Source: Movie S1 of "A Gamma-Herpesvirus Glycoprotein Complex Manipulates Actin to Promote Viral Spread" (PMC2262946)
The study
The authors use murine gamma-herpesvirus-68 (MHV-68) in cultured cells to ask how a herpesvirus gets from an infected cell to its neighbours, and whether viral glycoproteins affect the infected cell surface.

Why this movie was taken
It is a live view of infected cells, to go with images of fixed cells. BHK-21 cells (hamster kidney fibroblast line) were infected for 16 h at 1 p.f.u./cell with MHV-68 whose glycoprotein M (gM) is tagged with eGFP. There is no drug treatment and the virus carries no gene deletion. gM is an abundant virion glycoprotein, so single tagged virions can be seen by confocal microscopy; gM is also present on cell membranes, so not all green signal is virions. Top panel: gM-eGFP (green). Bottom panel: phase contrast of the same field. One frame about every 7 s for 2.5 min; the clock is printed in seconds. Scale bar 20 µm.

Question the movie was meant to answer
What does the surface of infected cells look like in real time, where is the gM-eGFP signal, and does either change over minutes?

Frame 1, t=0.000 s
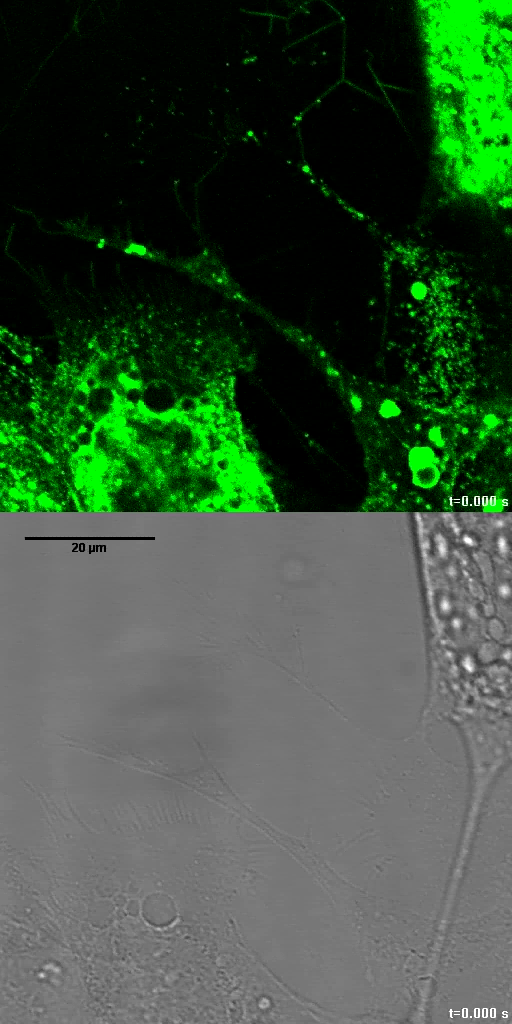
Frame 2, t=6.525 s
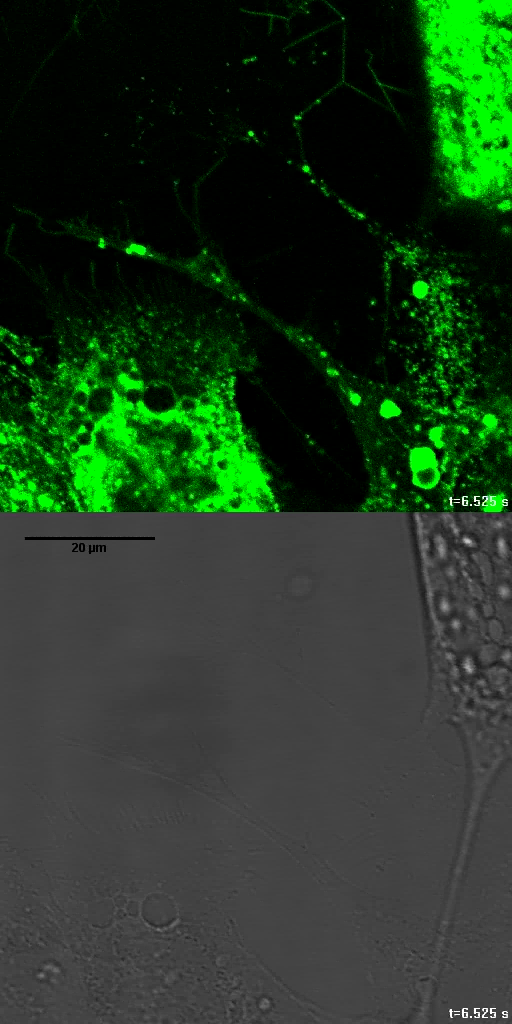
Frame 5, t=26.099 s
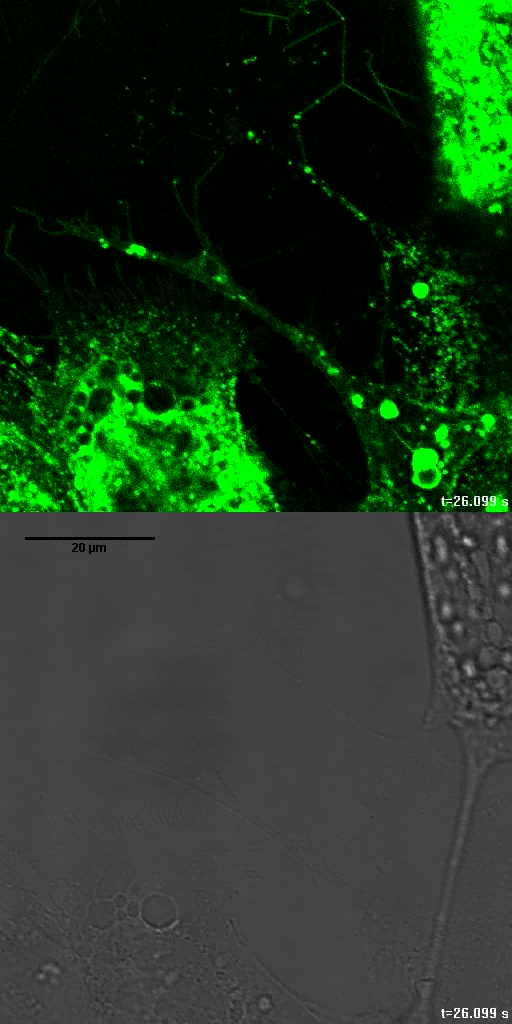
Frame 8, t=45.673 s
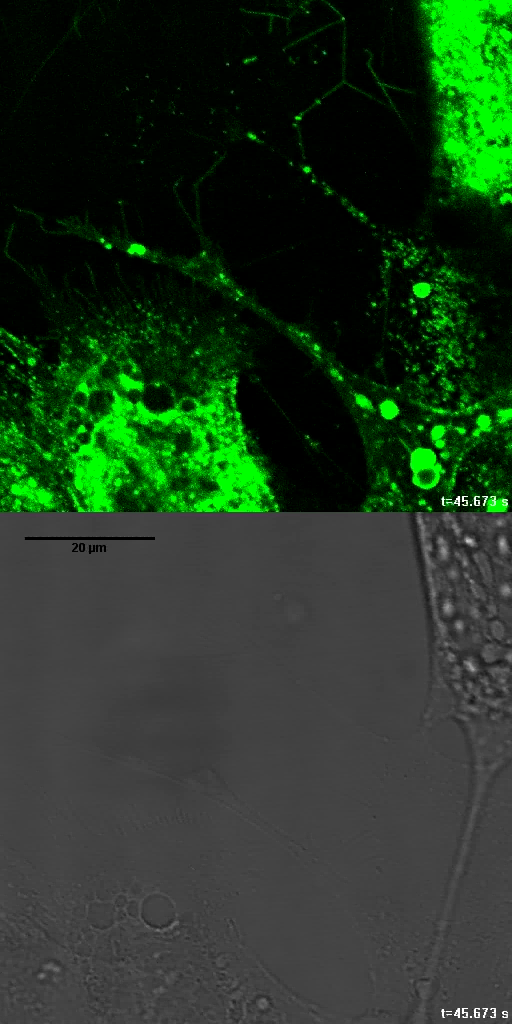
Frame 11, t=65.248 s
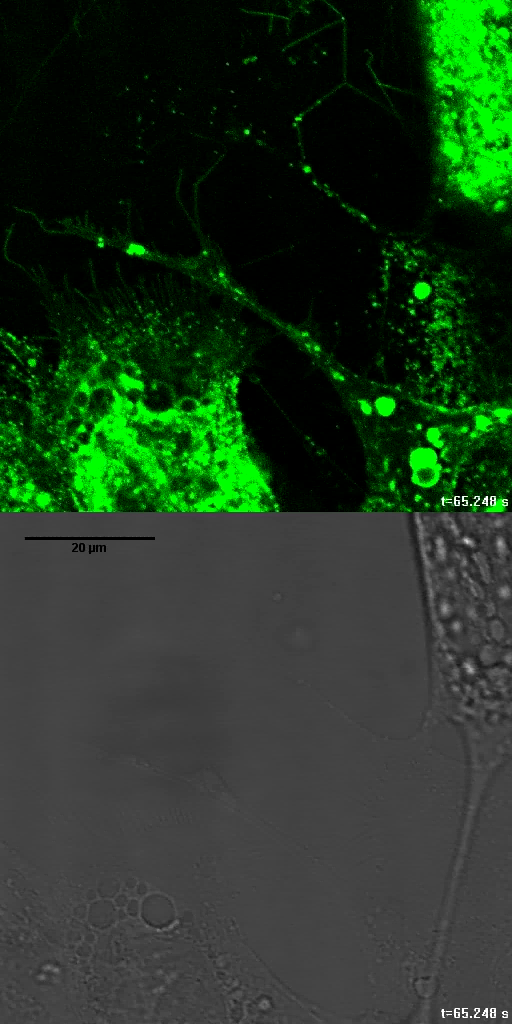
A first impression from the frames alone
A gM-rich body creeps one way along a curved edge toward the process base, and more gM-rich material follows it. Seen: a round gM body starts alone on this edge. By eye it is progressively nearer the hollow vesicle at 46, 65, 85 and 104 s, a net shift of very roughly 2 µm. More bright bodies appear behind it from the field edge, until an almost continuous bright band forms at 130-144 s. The notes treat these as bodies briefly lined up and report no sustained transport. A slow, same-direction approach differs from the back-and-forth motion of the paired bodies. Inference: slow centripetal flow of membrane or cortex, a feeding tubule, or macropinosome-like compartments moving inward. Identity between frames is uncertain because the bodies merge optically.

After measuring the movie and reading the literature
Viral-protein bodies creep inward, jerkily, along cell edges
A bright body carrying a herpesvirus envelope protein moved about 2 micrometres along a cell edge, but with reversals shared by a neighbour, so this one track does not prove directed transport; on two long cell processes in the paper's other movies, most tracked dots drift slowly inward.

The first reader saw a gM-rich body creep along a curved edge while more gM-rich material followed. Directed transport needs a net drift beyond chance, and the test came out against it: a persistent random walk with the same steps gives so large a shift 37% of the time. The shift itself is real. The body ends 2.3 µm nearer the process base after 150 s, with negligible stage drift. It advances 2.4 µm, slides back 1.3 µm and advances again, and a neighbour that goes nowhere overall makes nearly the same steps (r=0.79). So the edge is rocking; about 0.6 µm/min of approach remains after subtracting the neighbour.

A second body does enter from the field edge and moves the same way (2 of 2 bodies). The late band is bodies and dots falling into line: signal in a fixed box rises and falls without lasting gain. Saturation prevents measuring gM amount.

The longer gM movies show a bias. On the Movie S2 process, 43 of 58 tracks go toward the base and 8 away. On the single process in Movies S3 and S4, 7 of 8 and 19 of 24 tracks go toward the cell, with 0 and 2 away. Reversed movies give mirror results, and distal dots in S2 mostly stay still (14 of 21). Figure 2B places the cell left of the S3 field. But these are two processes only. The S2 process, seen earlier in Movie S1, showed no bias (10 in, 8 out of 26), looser thresholds weaken the majority, and the S3 process may itself shorten at about 0.1 µm/min.

The paper says dots and vesicles moved 'rapidly and bi-directionally', and infers that virions on fronds are carried outward to neighbours. It reports no net direction in the passages read, and its stills span 50 s. Figure S2 supports dots on fronds being outside the cell; Figure 5 shows actin in fronds, and tubulin enters larger processes. Both surface flow and microtubule traffic therefore remain possible.

Inward drift of viruses along protrusions is well known: incoming papillomavirus moves at about 2 µm/min with actin flow. What is left as new is the direction for gamma-herpesvirus material on the producing cell's own processes. Cause is untested: no live actin or membrane marker, inhibitor or uninfected control.

Verdict: real but jerky displacement, no proof of directed flow in Movie S1, and a modest case of a known kind resting on two processes.

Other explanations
1. Edge rocking or local contraction carrying bodies together: seen (step r=0.79 with the neighbour, 0.54 with body 2); leaves 0.62 µm/min unexplained. About 35% as the whole S1 explanation.
2. Persistent random or bidirectional vesicle movement, as the paper says: not excluded for body 1 (P=0.37) and matches the even split in S1's long process; disfavoured in S2-S4. About 30%, overlapping rival 1.
3. Microtubule traffic of vesicles inside the process: the paper finds tubulin in larger processes and proposes virion-laden vesicles travel there. Not testable; plausible for the large bodies.
4. Process shortening: S3 phase shifts about 0.08-0.14 µm/min the same way, less than the 0.3-0.6 µm/min of the dots. Partial contributor.
5. Focus change or entry into the section: could explain body 2 appearing, as some areas dim and others brighten; not the sideways motion. About 10%.
6. Feeding tubule or fusion into a band: not supported. About 5%.
7. Macropinosomes: not testable without a fluid marker.
8. Stage drift: excluded.

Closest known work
PMC2518865 (opened in passages), nearest: incoming HPV-16 pseudovirus on HeLa protrusions moves to the cell body at 2.2±0.8 µm/min by actin retrograde flow, with drug tests. Same: slow inward drift on protrusions. Differs: incoming particles, several times faster, mechanism tested. Left as new: the same direction for gM-labelled gamma-herpesvirus material on the producing cell's own processes, on 2 processes, mechanism untested.
PMC2262946 (source, opened): same movies; bidirectional movement stated, outward carriage inferred, net inward drift not mentioned.
PMC2777510 (opened in passages, a check, review): retrograde drift as a general property of surface-bound viruses, including transmission along filopodia from infected to uninfected cells.
PMC5299216 (search abstract only): beads carried rearward by actin on 3T3 lamellipodia.
PMC3369929 (search abstract only): HIV on filopodia of infected dendritic cells.
No search (8 run) returned a measured inward drift of gamma-herpesvirus particles on the producing cell.

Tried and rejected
Paths in checks (inner part) and 13 (first S2 path), and the S1 paths in a check, left or missed their structures; the fibre path in a check also missed. Only the a check line mean is quoted from these, with the fixed-box result beside it. Two S1 control-bead seeds in a check never locked on and the third moved about 0.8 µm along the axis, so only image registration is used for drift. The a check tracker gave 0 outward tracks in S3/S4; one-to-one linking at lower thresholds does find some outward tracks. S1 process flow was retested with tracks and came out undirected. My earlier by-eye statement that the S3 process end stays in place was tested and weakened. A lasting gM rise along the edge was not found.

